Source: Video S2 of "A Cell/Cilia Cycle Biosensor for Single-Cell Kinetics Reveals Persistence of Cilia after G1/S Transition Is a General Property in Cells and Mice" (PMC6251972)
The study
The authors built a single construct, Arl13bCerulean-Fucci2a, that labels cilia and reports cell cycle stage in living cells, and used it in cultured cells and mice.

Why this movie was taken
It belongs to a modified wound-healing assay on mouse NIH 3T3 fibroblasts stably carrying the biosensor. Cells were seeded densely inside a silicon ring; the ring was removed the next day, leaving a cell-free space (dark area at right in the first frame). ARL13B-Cerulean marks primary cilia; nuclear mCherry-hCdt1(30/120) marks G1; nuclear mVenus-hGem(1/110) marks S/G2/M. The display colours are not stated for this movie; from the fluorophores, they are presumably cyan (cilia), magenta (G1) and yellow (S/G2/M). Single panel, live confocal imaging, single Z plane. Printed clock 00:40 to 45:00 hr, which works out at 20 min per frame (the methods say 10 min). Scale bar 100 µm.

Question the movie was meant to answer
When cells are given a free edge, does the position of the cilium relative to the nucleus bear any relation to cell movement, and if so, when?

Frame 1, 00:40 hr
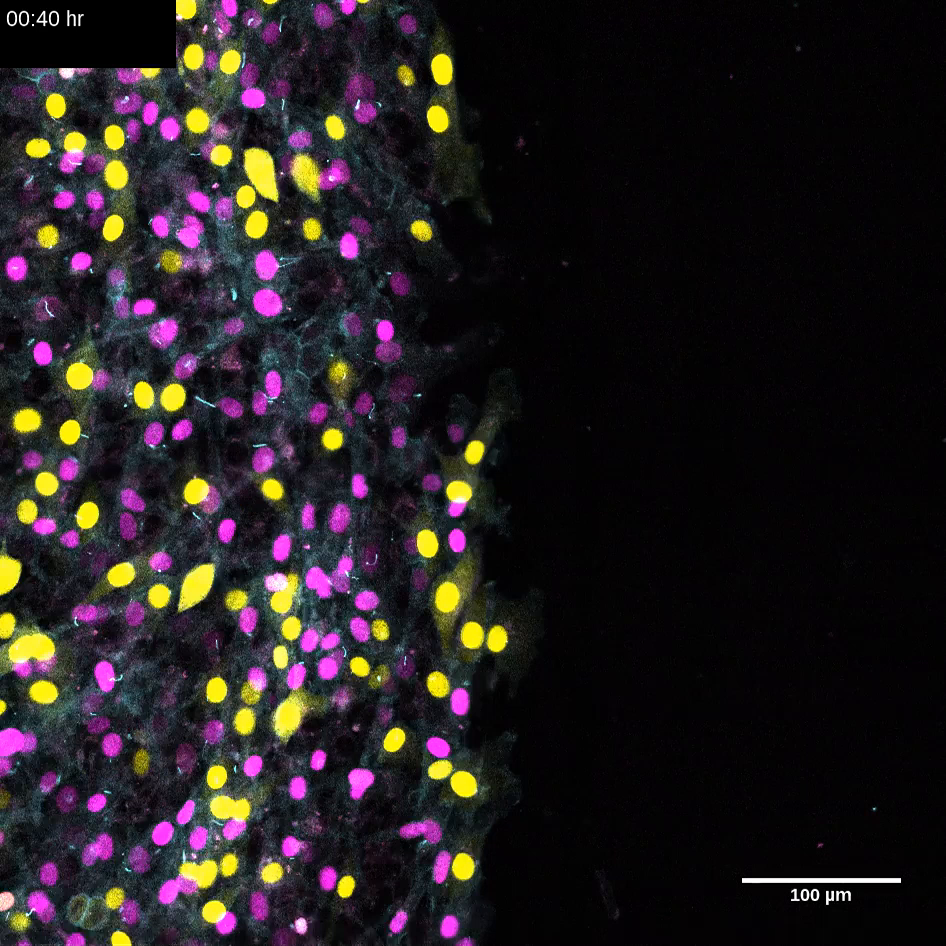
This is a crowded sheet of NIH 3T3 fibroblasts that has just gained a free edge. Because a ring was lifted off, rather than the sheet being scratched, the border cells respond mainly to open space and lost neighbours, not to crushed cells.

Each fibroblast can build one primary cilium, an antenna of microtubules grown from the mother centriole, usually in G1 or quiescence and taken down before division. ARL13B, a small GTPase of the ciliary membrane, marks it. The Fucci pair works by timed destruction: hCdt1 is degraded once S phase begins, and hGem is degraded from late mitosis through G1. Since the cilium sits on the centrosome, its side of the nucleus may report cell polarity; the experiment asks whether that relates to movement.

The sheet is still cycling asynchronously, with hCdt1 and hGem nuclei intermixed, and hGem nuclei are well represented along the border. Short ARL13B rods lie scattered among the nuclei, pointing in varied directions, and weaker Cerulean outlines some cell bodies. Several border cells already push broad, ragged protrusions, probably lamellipodia, into the empty space while their nuclei stay behind. Spreading has therefore begun, but one frame cannot show migration, and a single plane will miss some cilia.

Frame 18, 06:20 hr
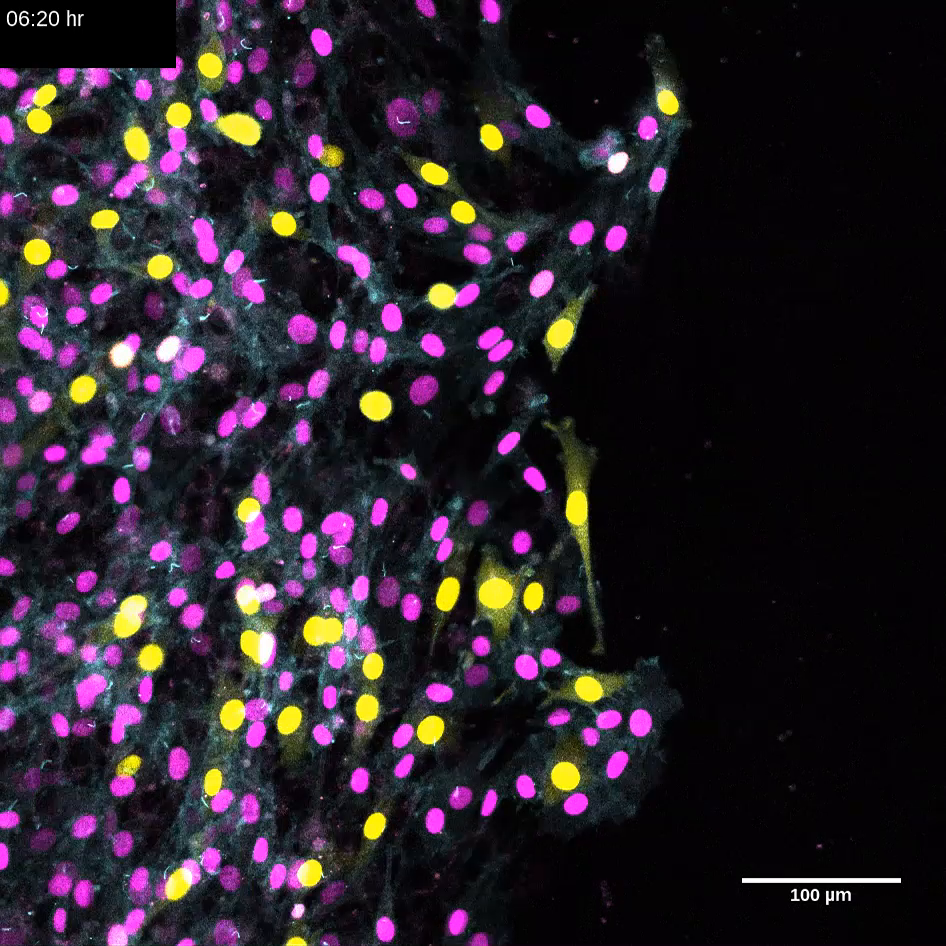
The fibroblasts have turned spreading into migration, advancing as uneven groups rather than as a level front, and mitosis changes who leads. In the upper group, an hGem cell holds the tip for about 130 µm at roughly 27 µm/h, then fills with hGem by 05:40, rounds at 06:00 and has lost the reporter by 06:20. A smaller hGem cell that has run about 250 µm along the edge, roughly 44 µm/h, now takes the tip. A second group spreads below as a broad lobe, while the border near the bottom barely advances. Between them, one hGem cell lies stretched along the edge. Nuclei behind the front have moved apart and gaps have opened, as expected of fibroblasts, which keep looser contacts than epithelial cells.

Motility is not confined to one cycle stage, since hGem and hCdt1 nuclei both move outward. The hGem share of nuclei falls from about a third to a sixth: many cells divide and return to G1 while few enter S phase, perhaps because the cells were crowded before release. ARL13B rods persist within the sheet, but at this scale they show no clear shared orientation with the advance.

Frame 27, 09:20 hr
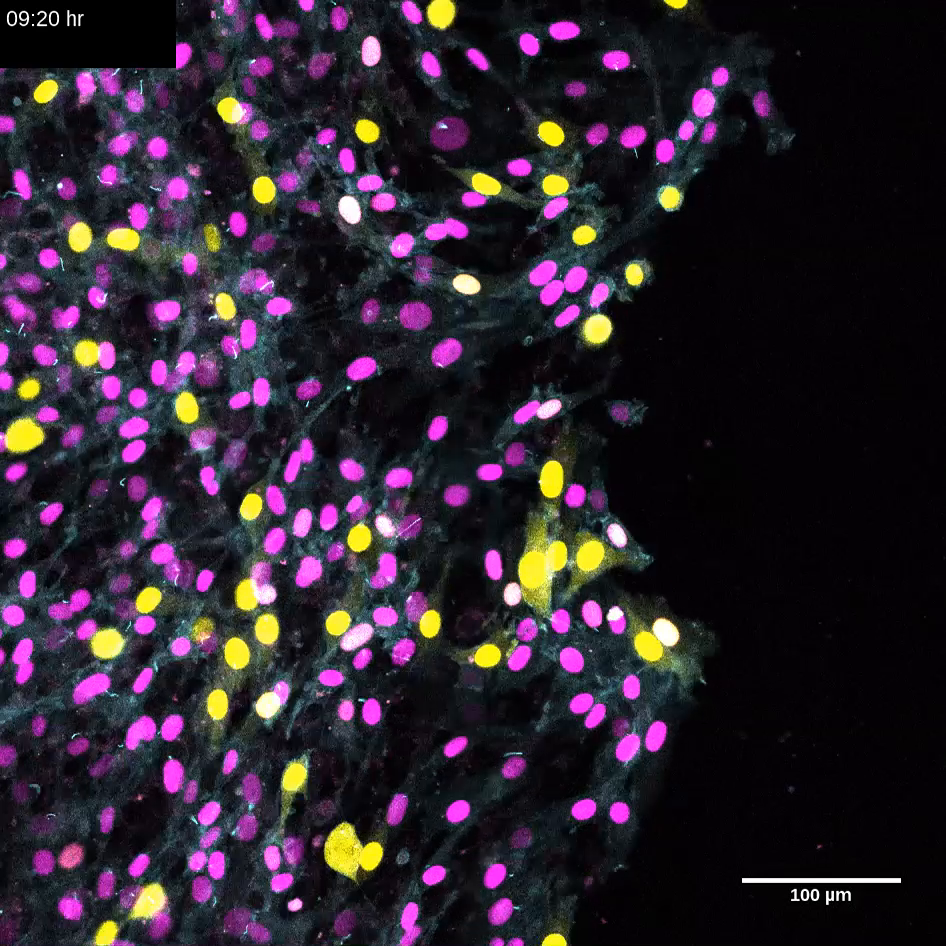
The advancing fibroblasts keep changing places at the front, so leadership looks temporary rather than fixed. The hGem cell at the tip of the upper group moves sideways along the edge, and beside it the divided leader leaves two Cerulean-outlined daughters that regain faint hCdt1 by 07:00, marking early G1. One of them, followed frame to frame, now extends the foremost lamellipodium, about 70 µm beyond the old tip, so a newborn cell can lead within about three hours of mitosis. Lower down, the stretched hGem cell pulls in its long process and broadens, while an hCdt1-positive neighbour slips past its outer side.

The cell cycle runs on during this movement. In the lower lobe, hGem briefly fills a whole cell, as expected when the nuclear envelope breaks down in mitosis, then disappears, consistent with destruction at mitotic exit. An hGem cell on the border between the groups also rounds by 09:00. Border nuclei gain hGem alongside hCdt1, and three in the upper group become hGem-only by 09:00, marking entry into S phase. G1 arrest is therefore not required for advance. ARL13B rods still lie beside many hCdt1 nuclei, without a clear common direction.

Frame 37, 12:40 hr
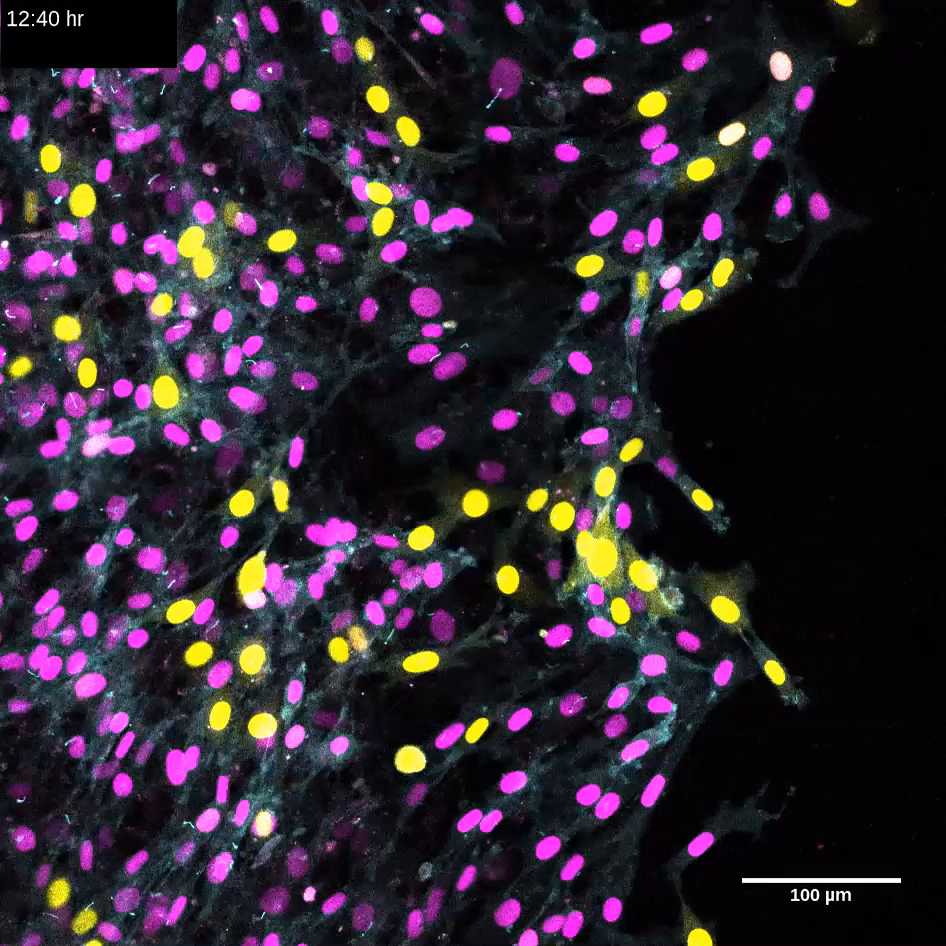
The front is now breaking into narrow streams, as pioneer fibroblasts outrun their neighbours while still cycling. The faint-hCdt1 leader of the upper group moves about 75 µm, largely along the edge toward the lower group, while elongated cells line the concave border between them and a wide gap opens behind. From the lower lobe, slender hGem cells reach past the old front. The sluggish bottom border now also sends out an hCdt1 cell with a long, ruffled protrusion.

Mitosis continues at the front itself. The round cell on the concave border has lost hGem by 09:40, and two lobe cells fill with reporter and lose it, by 11:00 and 12:40. Behind the lobe another withdraws its processes and becomes round. Two nuclei there make the G1-to-S switch as they move, gaining hGem and losing hCdt1 over roughly 2 h, consistent with degradation at S-phase entry, and the dual-labelled border nuclei likewise give way to hGem alone. Reduced crowding may favour this, but there is no confined control here.

ARL13B rods persist beside moving hCdt1 nuclei, so migration does not require cilium loss; their orientations still vary.

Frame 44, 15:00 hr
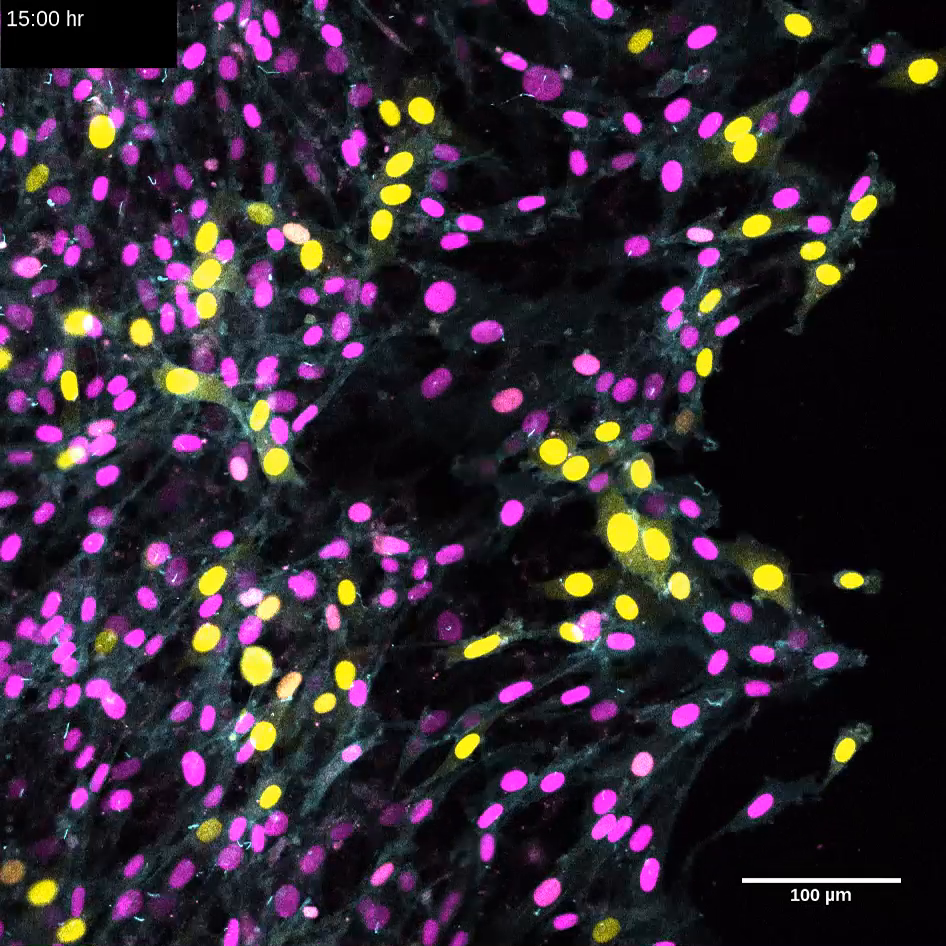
Individual fibroblasts now break contact with the sheet and migrate alone, showing how loosely the groups are joined. From the lower lobe, one slender hGem cell separates, contracts and re-extends in a new direction. Another passes its broad hGem neighbour and ends up ahead, about 105 µm from its start, roughly 45 µm/h. Retraction of the rear after loss of adhesion probably helps. Cells along the concave border mostly slide sideways, one hGem cell toward the upper group.

The upper group gains a new leader, an hGem cell that comes in along the edge and moves about 65 µm outward behind a broad lamellipodium. The dual-labelled nucleus behind it loses hCdt1 by about 13:40 but barely advances, whereas one at the concave border makes the same switch by 14:40 while moving about 90 µm outward. S-phase entry therefore neither halts migration nor drives it.

Division continues behind the front: one hGem cell rounds up, then gives two faint daughters by 14:20. The cell seen rounding earlier loses hGem within 20 min, supporting mitosis. ARL13B rods persist beside hCdt1 nuclei near the edge, without a clear common orientation.

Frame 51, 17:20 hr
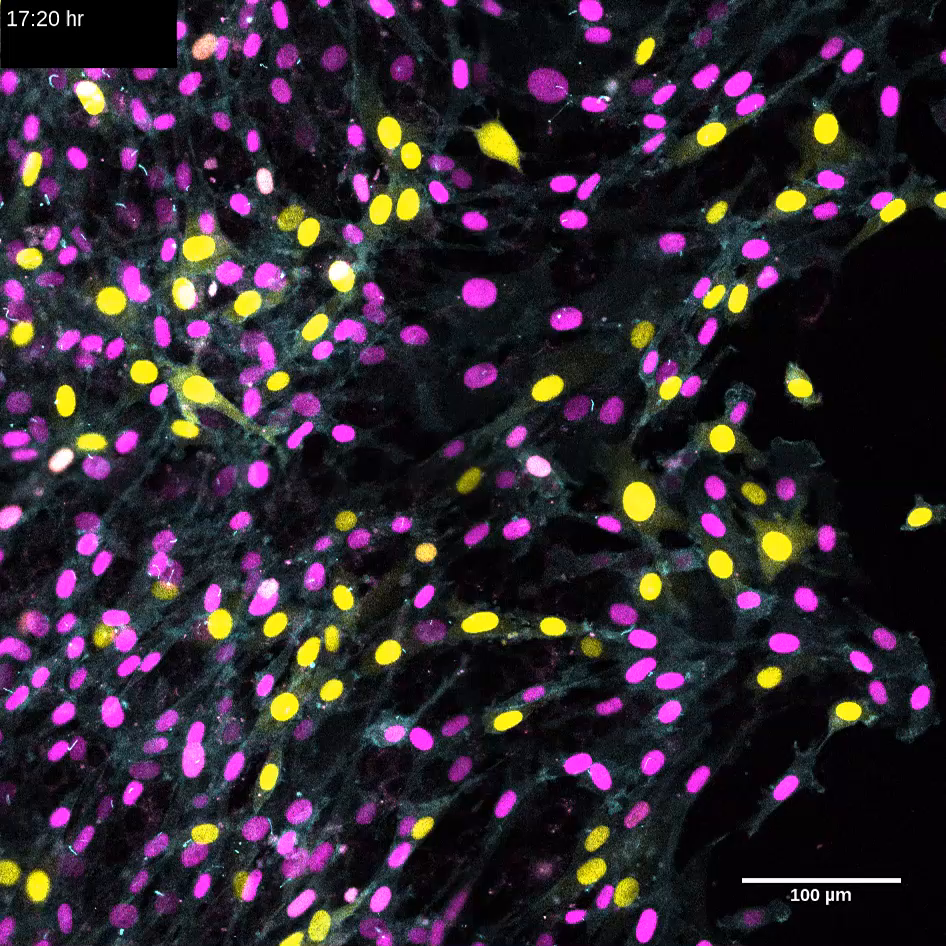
A burst of mitosis runs through the lower lobe, while cells at its outer border keep advancing. Two hGem cells there fill with reporter by 15:20, as expected once the nuclear envelope opens. Each gives two faint daughters, by 15:40 and 16:00; a third rounds at 16:00 and is a pair of faint hGem bodies by 16:20, and a fourth rounds then and has lost hGem by 17:00. Young daughters respread within about an hour, their Cerulean-outlined edges ruffling, and some regain faint hCdt1, marking early G1. At 17:20 a cell behind the upper group similarly fills with hGem.

S-phase entry continues too: a lower-border nucleus exchanges hCdt1 for hGem by about 16:40 while travelling about 95 µm outward, roughly 40 µm/h.

Detached fibroblasts do not simply head for open space. One hGem cell leaves the upper group and migrates along the gap toward the lobe; another draws back until 16:00, then moves out alone. Free space permits movement, but direction probably also reflects each cell's changing protrusions. ARL13B rods still show no clear common orientation.

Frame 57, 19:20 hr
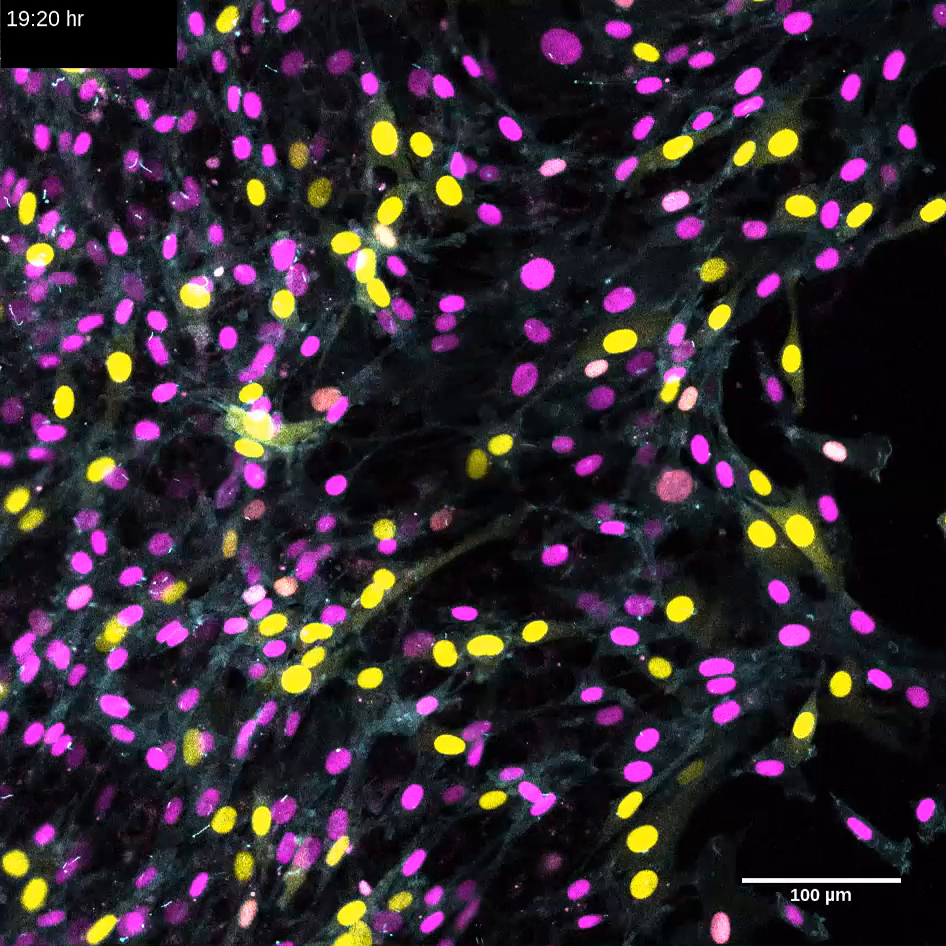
One fibroblast in the lower lobe appears to leave G2 without dividing. Its unusually large nucleus carries strong hGem until 18:20, then loses it gradually while hCdt1 appears, ending dim and mostly hCdt1 at 19:20. It stays single, and I see no rounding or filling of the cell with hGem. That suggests premature APC/C-Cdh1 activity, which destroys hGem and, in other cells, often follows p53/p21 activation; the result would be a G1-like cell with doubled DNA. Stress or light damage could be the trigger.

By contrast, a neighbouring hGem cell rounds by 17:40 and loses hGem by 18:20, and the filled cell behind the upper group does so by 18:00, both consistent with mitosis. Behind the lobe, a dual-labelled nucleus becomes hGem-only within about an hour.

Direction remains reversible: a lone hGem cell stretches back toward the upper group, and a lower one retreats about 50 µm after advancing. An hCdt1 cell gaining hGem moves outward behind a ruffling lamellipodium. ARL13B rods still show no common orientation.

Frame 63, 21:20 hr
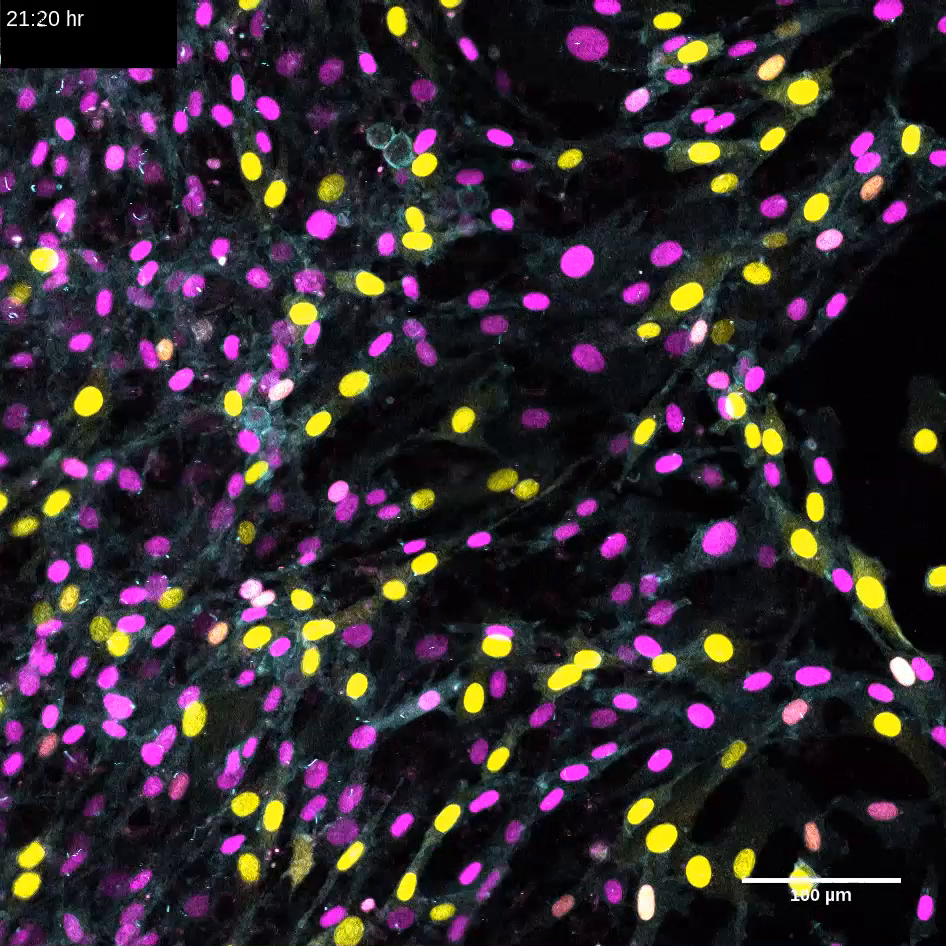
Cycle entry, division and migration run side by side, even within one cell. The lone outer fibroblast that was gaining hGem completes its G1-to-S switch, losing hCdt1 by about 20:20 while moving roughly 55 µm farther into open space. A lobe nucleus gains hGem from about 20:00 while advancing about 70 µm, but still carries hCdt1 at 21:20.

The large nucleus supports premature G2 exit: it stays single, its hGem is gone and hCdt1 rises. Its travel of about 40 µm suggests a viable cell, although ploidy is not measured.

Behind the upper front, an elongated hGem-filled cell at 20:40 rounds by 21:00; by 21:20, two round, Cerulean-outlined cells without hGem replace it. A similar pair appears deeper in the sheet. Rapid hGem loss fits destruction at mitotic exit.

Detachment is reversible: the lone hGem cell stretched toward the upper group contracts and rejoins the concave border. Other border hGem cells slide along the lobe, probably guided by contact with neighbours. ARL13B rods show no clear common orientation.

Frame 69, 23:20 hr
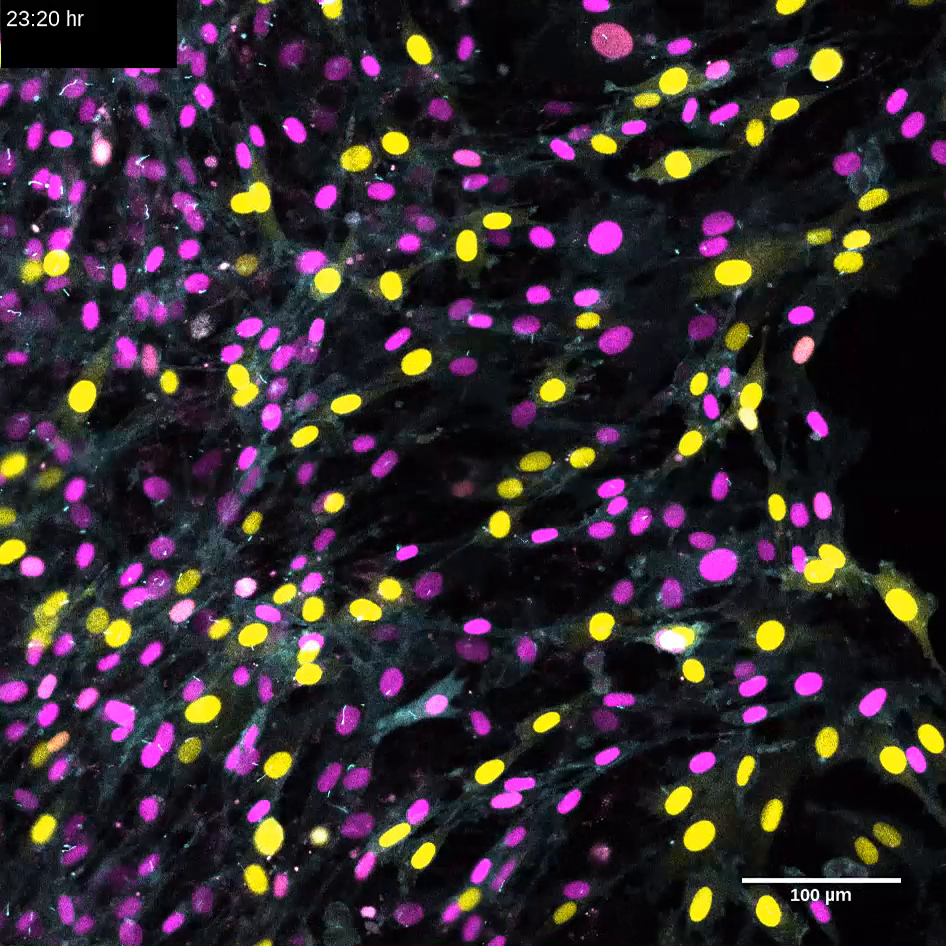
The front now sorts itself partly by filling its hollow: fibroblasts along the concave border between the two groups spread outward by roughly 30 µm, while their nuclei mostly shuffle along the edge. The outermost hGem-positive border cell advances only about 20 µm, and the lone cells beyond it leave the field, so speed varies greatly among neighbours.

S-phase entry continues in moving cells. Near the lobe's edge, two dual-labelled nuclei become essentially hGem-only by about 22:40, and a concave-border nucleus gains hGem, then largely loses hCdt1, as it migrates. A large hCdt1 nucleus in the upper group, not the G2-exit cell, gains hGem by 23:20. It is probably starting S phase, perhaps with raised ploidy.

Behind the front, one hGem cell rounds at 22:20 and is replaced by two faint daughters at 22:40; another does so by 23:00. The former G2-exit cell remains single and hCdt1-positive. ARL13B rods persist beside hCdt1 nuclei without a clear common orientation.

